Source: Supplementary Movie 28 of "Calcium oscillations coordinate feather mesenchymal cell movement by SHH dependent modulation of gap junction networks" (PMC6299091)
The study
The authors culture pieces of embryonic chicken dorsal skin, in which feather buds keep developing, and ask how ion channels, gap junctions and signalling molecules relate to the movement of mesenchymal cells, the cells beneath the bud's epithelium.

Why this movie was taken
It is the control skin, for comparison with drug-treated skins. Skin is from stage H&H 34 embryos. Nuclei carry histone H2B-GFP (green). 3D confocal stacks were taken every 3 min (about 1 min per scan); the printed clock, apparently h:min:s, runs from 00:00:00 to 09:15:38. Top left: original recording of the bud. Top right: mesenchyme only, after epithelial cells were segmented out. Bottom left, grey background: tracked mesenchymal nuclei as green dots with their trajectories; line colour represents time, and is not a fluorescent signal. Scale bars 50 µm. The frames do not label which side is anterior or posterior.

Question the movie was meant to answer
How do individual mesenchymal cells move in an untreated feather bud over this period, and is there any pattern in their direction or pace?

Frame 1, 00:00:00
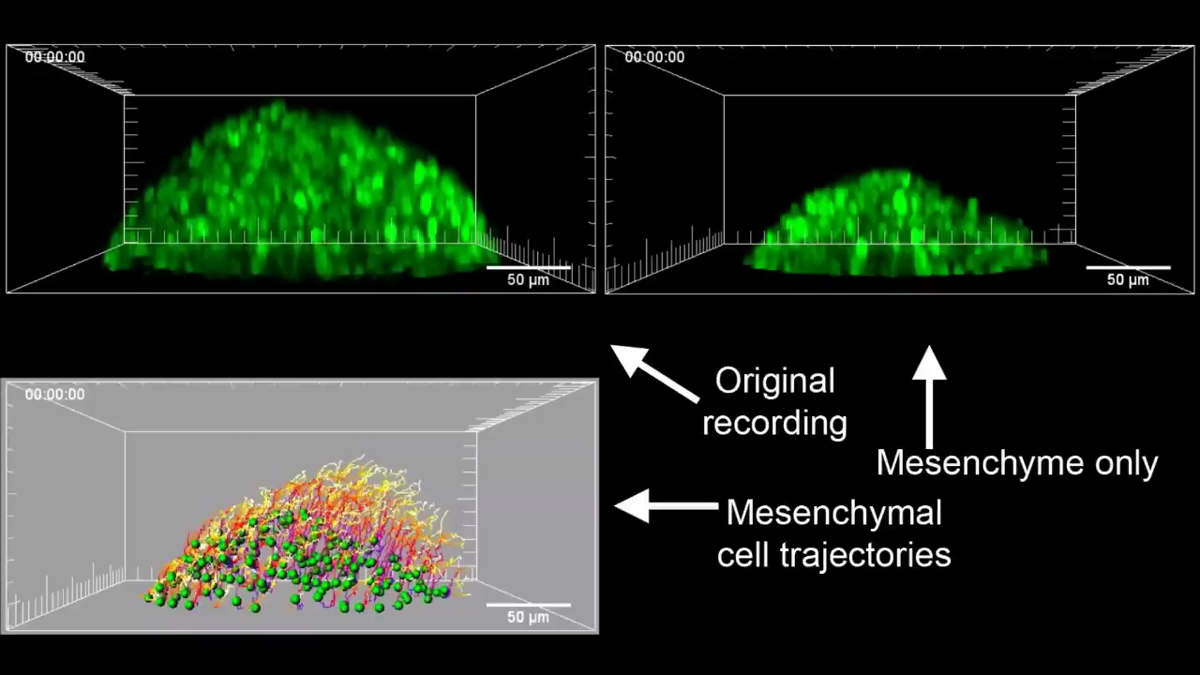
A feather bud is an outgrowth of embryonic skin, with an epithelial sheet capping a core of dermal mesenchyme. In feather development generally, mesenchymal cells first condense beneath the epithelium, and the two layers then exchange signals such as Shh, FGFs, Wnts and BMPs. As the round bud elongates, it acquires an anterior–posterior asymmetry and tilts. Elongation could draw on proliferation, on cell rearrangement or on directed migration. This untreated explant sets the baseline for asking whether ion channels and gap junctions, which could couple cells electrically or through calcium, help organise that movement.

At the start the bud is already a raised dome, roughly 200 µm across, so the mesenchyme has condensed and outgrowth has begun. H2B-GFP marks chromatin, and nuclei pack the whole dome; with the epithelium segmented away, a smaller, low mound of densely packed mesenchymal nuclei remains. The tracked cells sit mostly low in this core. Their complete trajectories appear to be drawn already, so the paths extending beyond the dots preview later movement: many run toward the bud tip and lean to the same side. That hints at coordinated displacement, but bulk tissue growth or drift could contribute, and pace cannot yet be judged.

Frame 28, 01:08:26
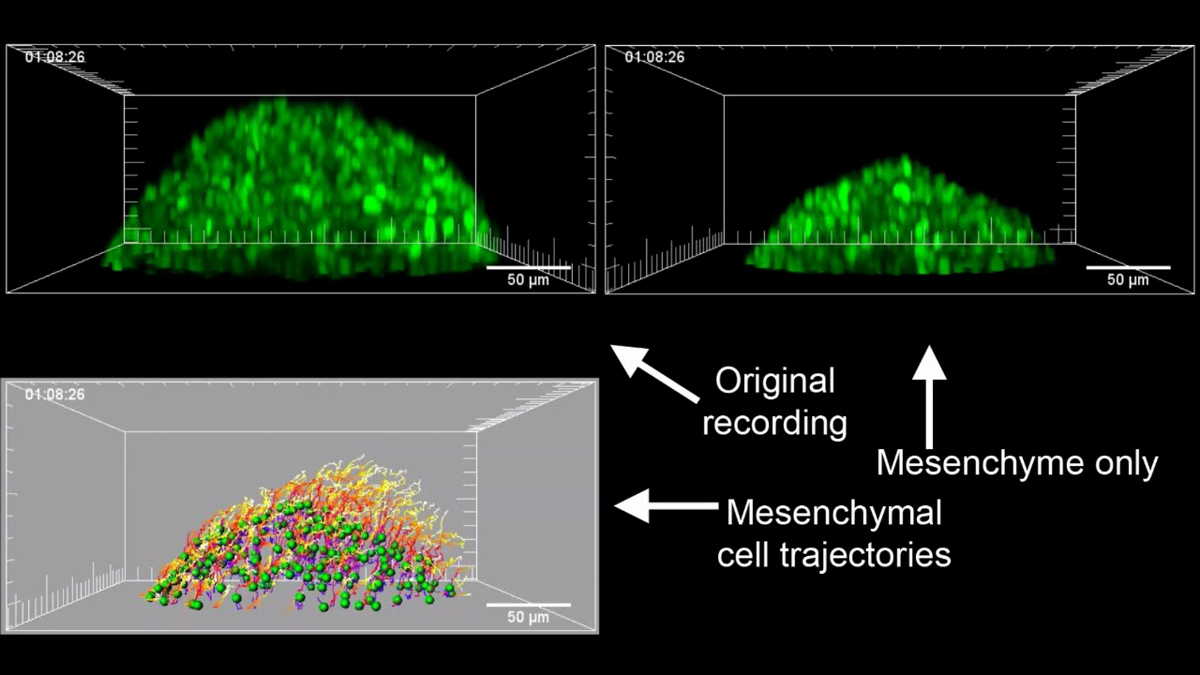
The mesenchymal core starts to push outward only in the second half of this period. For roughly the first 40 minutes the tracked cells hardly climb and the core's summit stays level; then both rise together, the cells at about 6 µm/h, and the summit gains roughly 7 µm and sharpens by 01:08. Its exact edge depends on where the epithelium was cut away. The summit also shifts toward the side to which the trajectories lean, and the whole bud's shoulder fills out there while its peak rises only slightly, so growth is already asymmetric. A small simultaneous lift of about 1.4 µm near 00:38 may be a shift of the explant rather than cell movement.

Cells keep their relative arrangement, with little obvious mixing, which suggests collective displacement. Active migration through matrix is one plausible driver. Pressure from proliferation or rearrangement below could also carry cells passively, and these nuclei alone cannot separate them. The unmoving base cannot rule out vertical drift, because the imaged volume cuts the tissue there. Several cells at the foot away from the lean do not rise while central cells climb, however, which makes drift unlikely as the sole cause.

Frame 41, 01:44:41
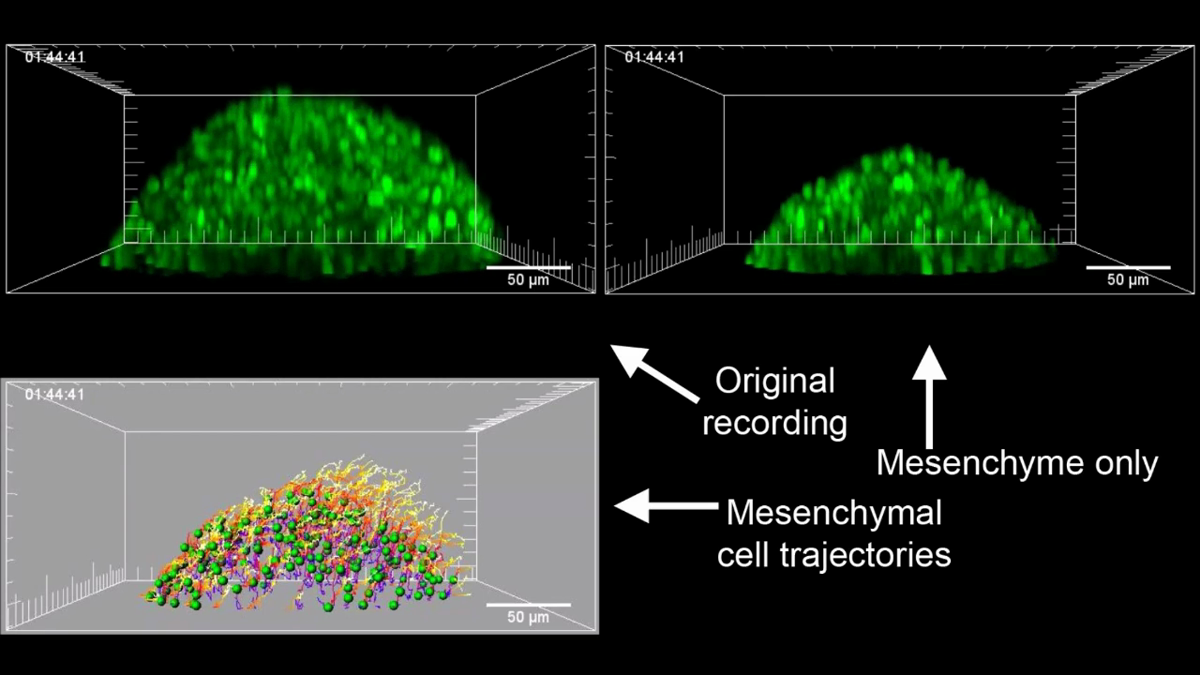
The mesenchymal core keeps elongating at the faster pace it reached late in the previous period, and the overlying epithelium rises with it. Its summit gains about 6 µm in 36 minutes and the peak of the whole bud gains a similar amount. The core's pointed outline also becomes rounder as its flanks fill in, most clearly on the side toward which the trajectories lean. The earlier sharpening was therefore not a lasting change in shape, and may partly have reflected where the epithelium was cut away.

Most tracked cells climb about 4 µm, roughly 6–7 µm/h, mainly toward the tip, with less sideways movement, and neighbours largely stay together. After the near-standstill of the first 40 minutes this is a sustained, shared burst of climbing rather than a constant creep. Collective displacement fits this best, perhaps held together by cell–cell and cell–matrix contacts. The matched rise of the two layers would be expected if the mesenchyme pushes the epithelium outward, but epithelial expansion could contribute. No nuclear division can be followed clearly enough to judge how much proliferation adds.

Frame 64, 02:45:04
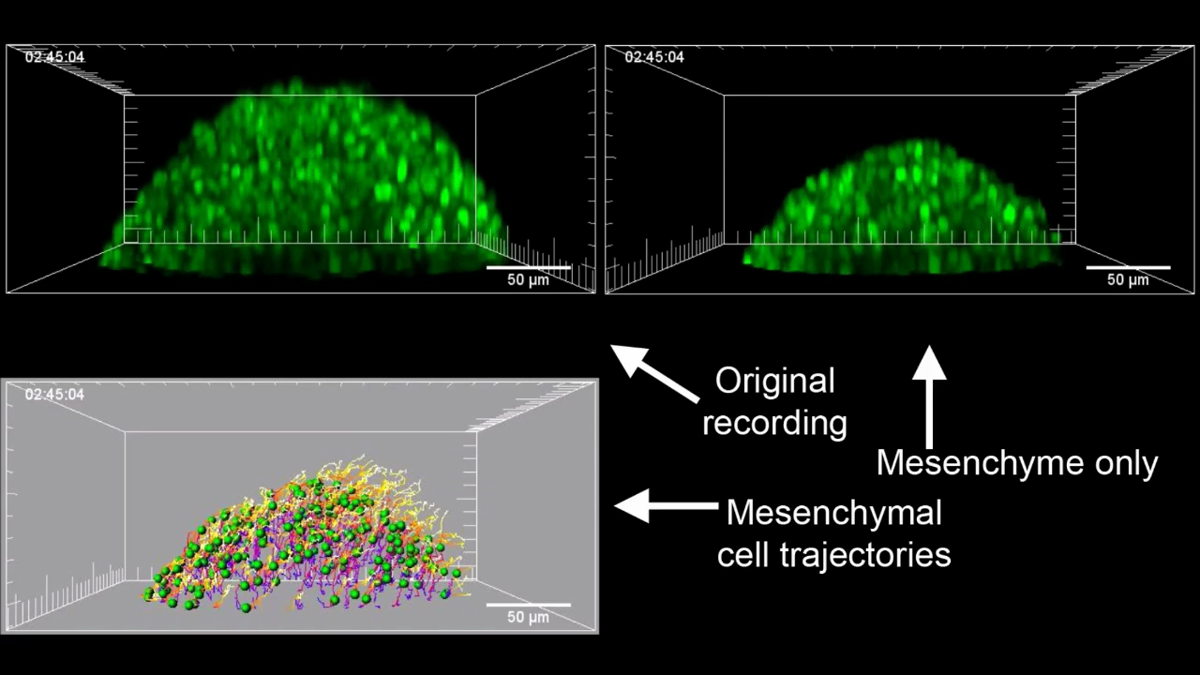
The mesenchymal core is now leaning as well as lengthening. Its summit rises only about 4 µm in an hour but shifts roughly 5–10 µm toward the side the trajectories favour. The flank on that side also edges outward while the opposite margin stays put, so the bud is becoming asymmetric rather than drifting as a whole.

Tracked cells have left parts of the central and leaning-side base, exposing the early segments of their paths, whereas cells at the opposite margin lag. Displacement therefore shares a direction but differs in pace by position. Near the leaning flank, two bright neighbouring nuclei slowly separate as the upper one travels roughly twice as far up and outward. They have no counterpart in the mesenchyme-only view, so they are probably epithelial and show the covering layer stretching there, not uneven mesenchymal movement.

The climb is not constant: tracked cells rise at about 5 µm/h until roughly 02:25 and about half as fast afterwards, and a sideways component of some 2–3 µm/h now accompanies it. Directed migration would explain the regional differences, probably through local guidance, but uneven tissue growth could produce a similar gradient.

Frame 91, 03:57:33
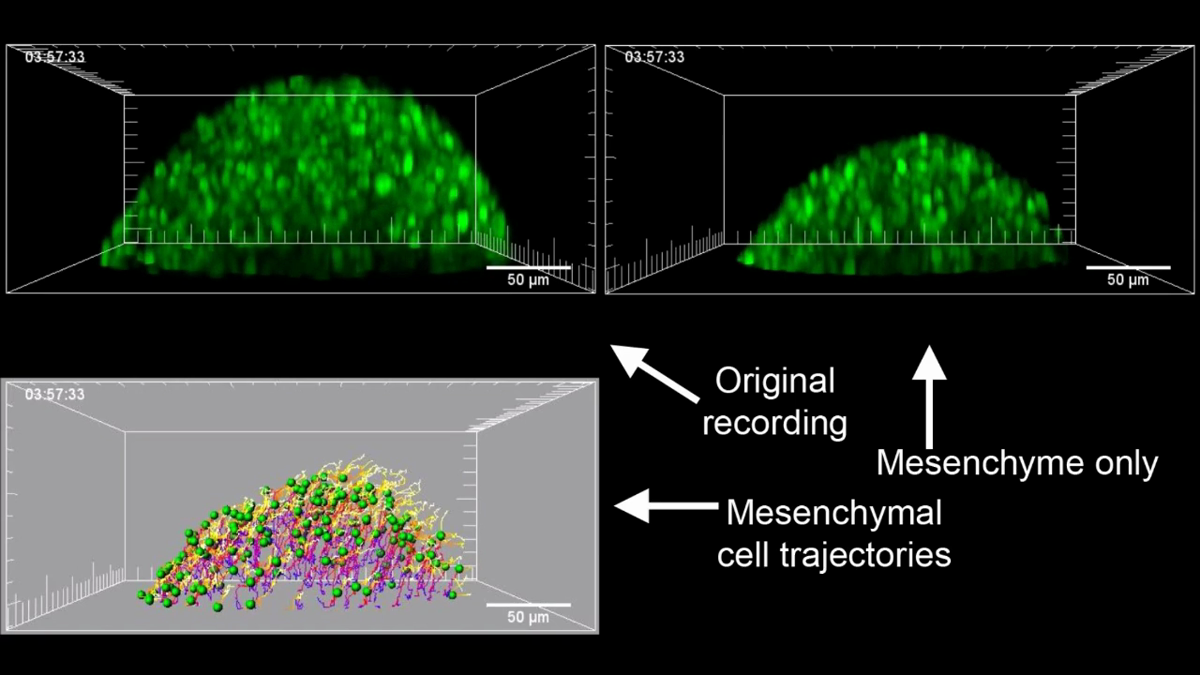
The mesenchymal core keeps elongating slowly, roughly 3–4 µm at its summit in 72 minutes, and its tracked cells are slowing with it, from about 3 to about 1 µm/h upward. The peak of the whole bud rises about 2 µm and its leaning shoulder fills out, although its top is starting to flatten against the limit of the imaged volume, so the two layers can no longer be compared exactly. The core's lean increases only a little, which suggests that tilting and lengthening need not advance in step.

More tracked cells have left the central base. On the side away from the lean the core's outline edges about 3 µm outward, but the outermost tracked cells there move outward by 1 µm or less, and some cells just inside them climb. That margin is therefore not strictly fixed, though part of its advance may come from segmentation or untracked cells.

Near the leaning flank, a large bright nucleus rises about 4 µm while close neighbours barely move; it is missing from the mesenchyme-only view, so it probably reports uneven movement of the epithelium. Locally guided migration probably contributes to the mesenchymal movement, but uneven growth or epithelial pull could give similar differences, and no clear divisions reveal how much proliferation adds.

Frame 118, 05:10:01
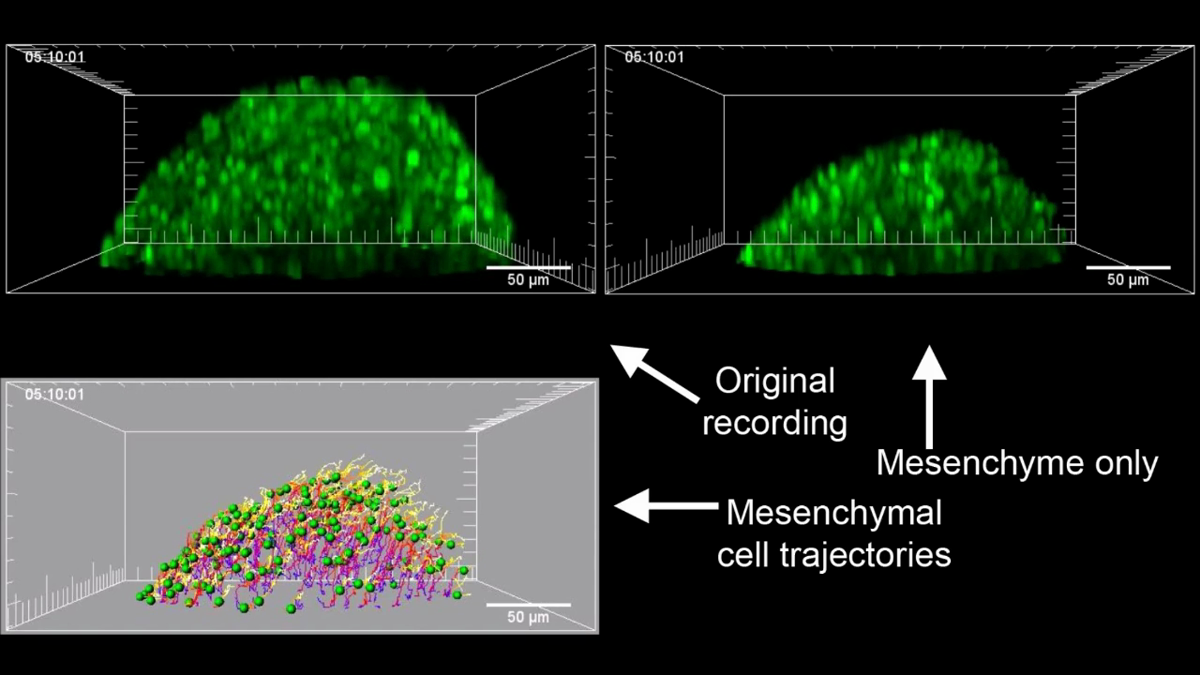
The mesenchymal core is now tilting more than it is lengthening. Its summit shifts roughly 10 µm toward the leaning side but rises only about 2 µm, while the shoulder on that side fills out and the opposite slope becomes longer and shallower. Tilt and elongation again advance out of step. The whole bud shows no clear rise, but its flattened top has probably reached the limit of the imaged volume, so this does not establish that the epithelium stopped advancing.

The tracked cells show the same switch. Their climb almost stops, averaging well under 1 µm/h, while they continue toward the lean and speed up from about 1.5 to 3 µm/h. The cells therefore change direction together rather than simply slowing. Several cells near the foot of the opposite slope are an exception, climbing about 2 µm/h although they lagged at the start, so fast and slow cells are not fixed classes. The outermost foot cells still hardly advance. A shared directional cue with locally varying pace would fit, as would bending of a core whose tip meets resistance; these nuclei cannot reveal the cue itself.

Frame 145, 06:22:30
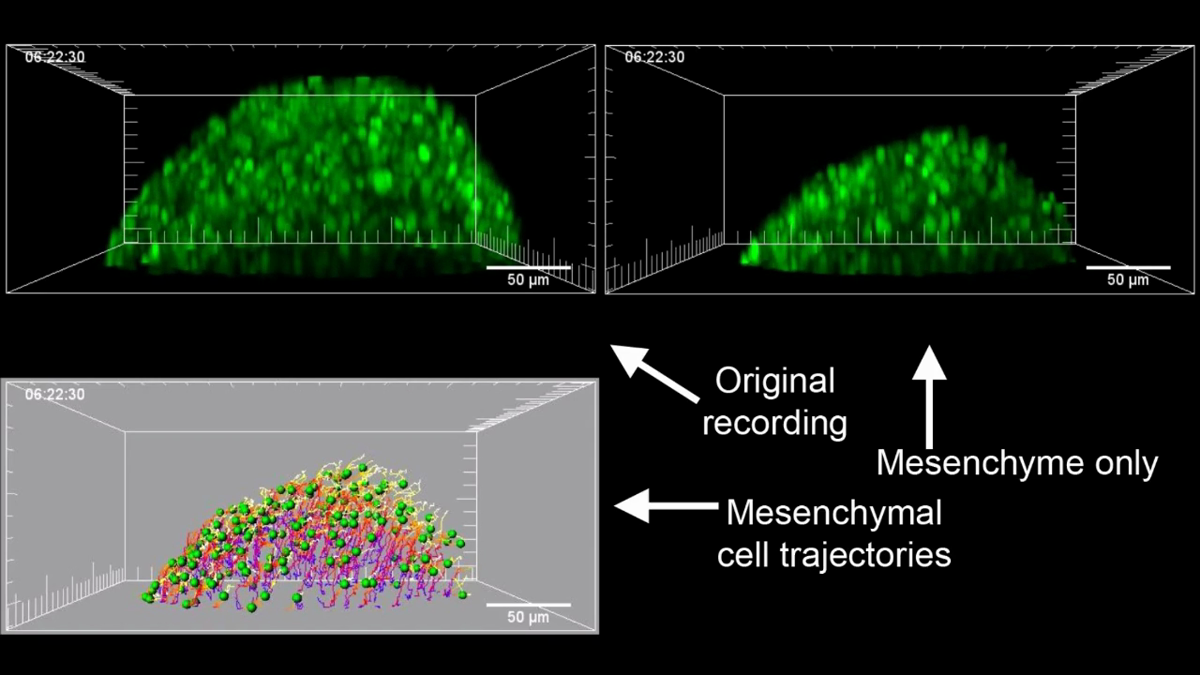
The mesenchymal core continues to tilt more than it lengthens, and the movement now includes cells at the foot of the slope away from the lean. Those cells shift about 4 µm toward the lean and the bud margin beside them about 2 µm, so that foot is not a fixed anchor. The core's summit gains only about 2 µm, and more of the central base is left behind.

Tracked cells in every region, from the foot to the leaning flank, move sideways at a similar 3–4 µm/h, the strongest shared sideways movement so far, and climb only about 1 µm/h. Such uniformity makes drift or bending of the whole core a more serious alternative to individual migration here. Rigid drift of the whole explant does not fully explain it: near the leaning flank, a large bright nucleus, probably epithelial because it is missing from the mesenchyme-only view, shifts by only about 1 µm while the mesenchyme moves about 4 µm. The core is therefore sliding or bending relative to at least part of its covering. Directed migration within a slowly deforming tissue would fit, but uneven growth remains possible.

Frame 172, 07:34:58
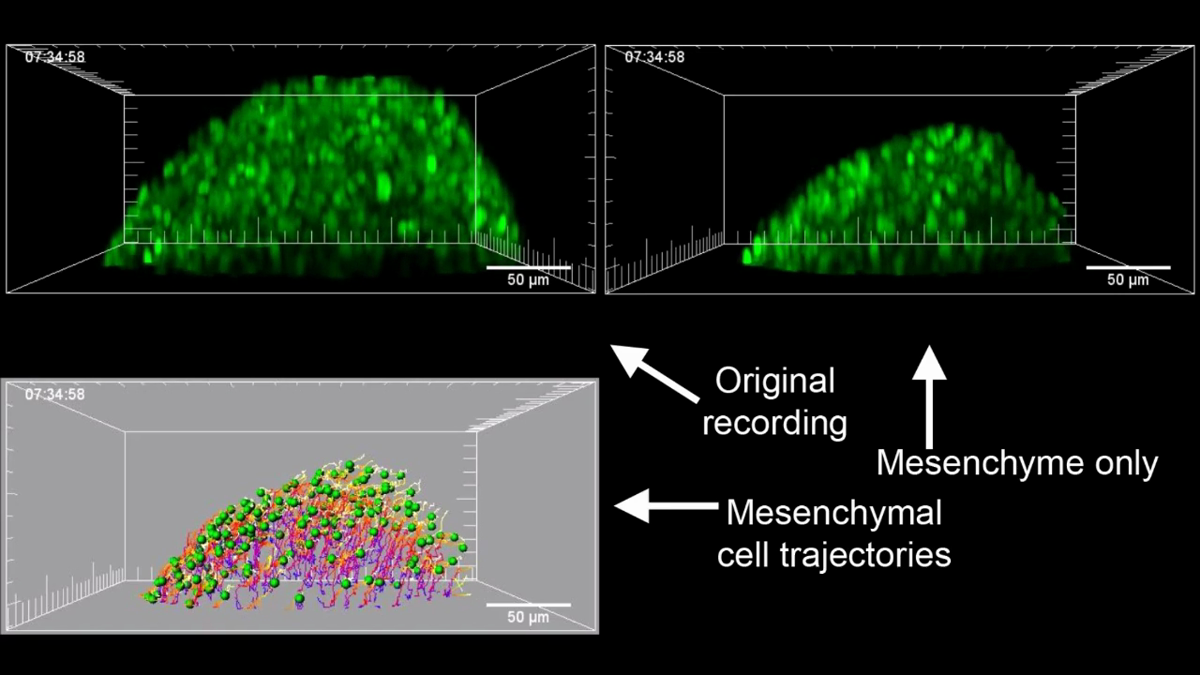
The mesenchymal core lengthens and tilts only slightly. Its summit rises about 3 µm and shifts by about as much toward the lean, while the upper slope away from the lean fills out into a smoother curve. Tracked cells move more slowly than in any earlier interval since the start, about 2.5 µm/h overall, mostly sideways. Their one brief lift, about 1.4 µm in a single time point near 06:46, is shared across the field and partly falls back, so it is more likely a shift of the explant than migration.

More of the central base has emptied as cells gather along the upper slope and near the core's surface. A few basal cells and those low on the leaning flank scarcely advance, so pace still varies with position. This gradual shift suits directed migration, perhaps with crowding beneath the epithelium filling the slope, though uneven growth or the segmentation boundary could contribute.

Near the leaning flank, two bright nuclei sink roughly 4–5 µm toward the base, the upper one also moving outward, against the mesenchymal trend. They have no clear counterpart in the mesenchyme-only view and are probably epithelial, perhaps carried by a stretching or bulging surface.

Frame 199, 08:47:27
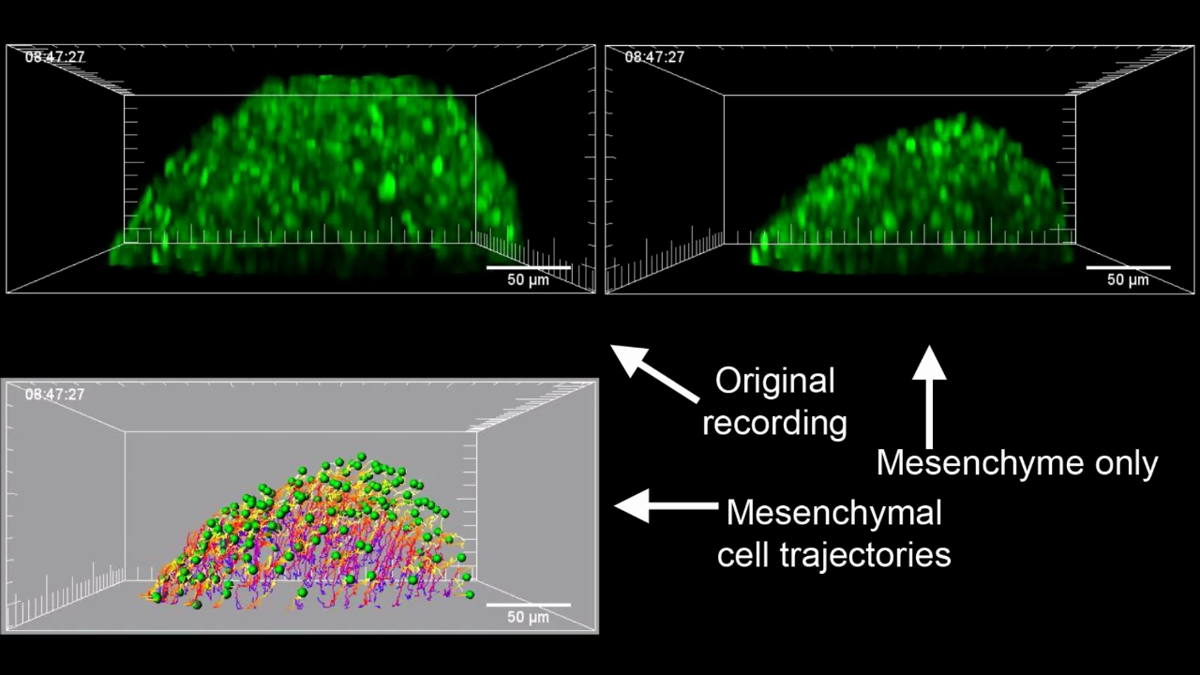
The mesenchymal core is tilting and lengthening together again, and its cells have picked up pace. Its summit rises about 5–6 µm and shifts some 4–8 µm toward the lean, and its opposite foot follows by about 5 µm. Tracked cells, which had slowed in the previous interval, now move at about 4.7 µm/h, upward and toward the lean together, fastest around 08:00–08:25. Because summit and foot share most of the sideways movement, tissue-wide deformation or explant drift may explain much of it. Simple drift would not explain the added height, nor the few tracked basal cells that stay near their starting points while most others now lie well along their paths, many close beneath the core's surface.

The number of tracked cells in view is about the same as before. Nuclear signal at the central and leaning-side base has faded further, while the upper core and the far foot stay bright. Fewer nuclei there would fit the departure of tracked cells, but light loss through the growing bud would look alike. The whole bud's flattened top broadens, suggesting that more epithelium has reached the imaged limit and that outgrowth continues beyond it.

Directional mesenchymal movement still fits best, with pace varying both by position and over time. Directed migration is probably superimposed on tissue growth, but these nuclei reveal neither the guidance cue nor proliferation's contribution.

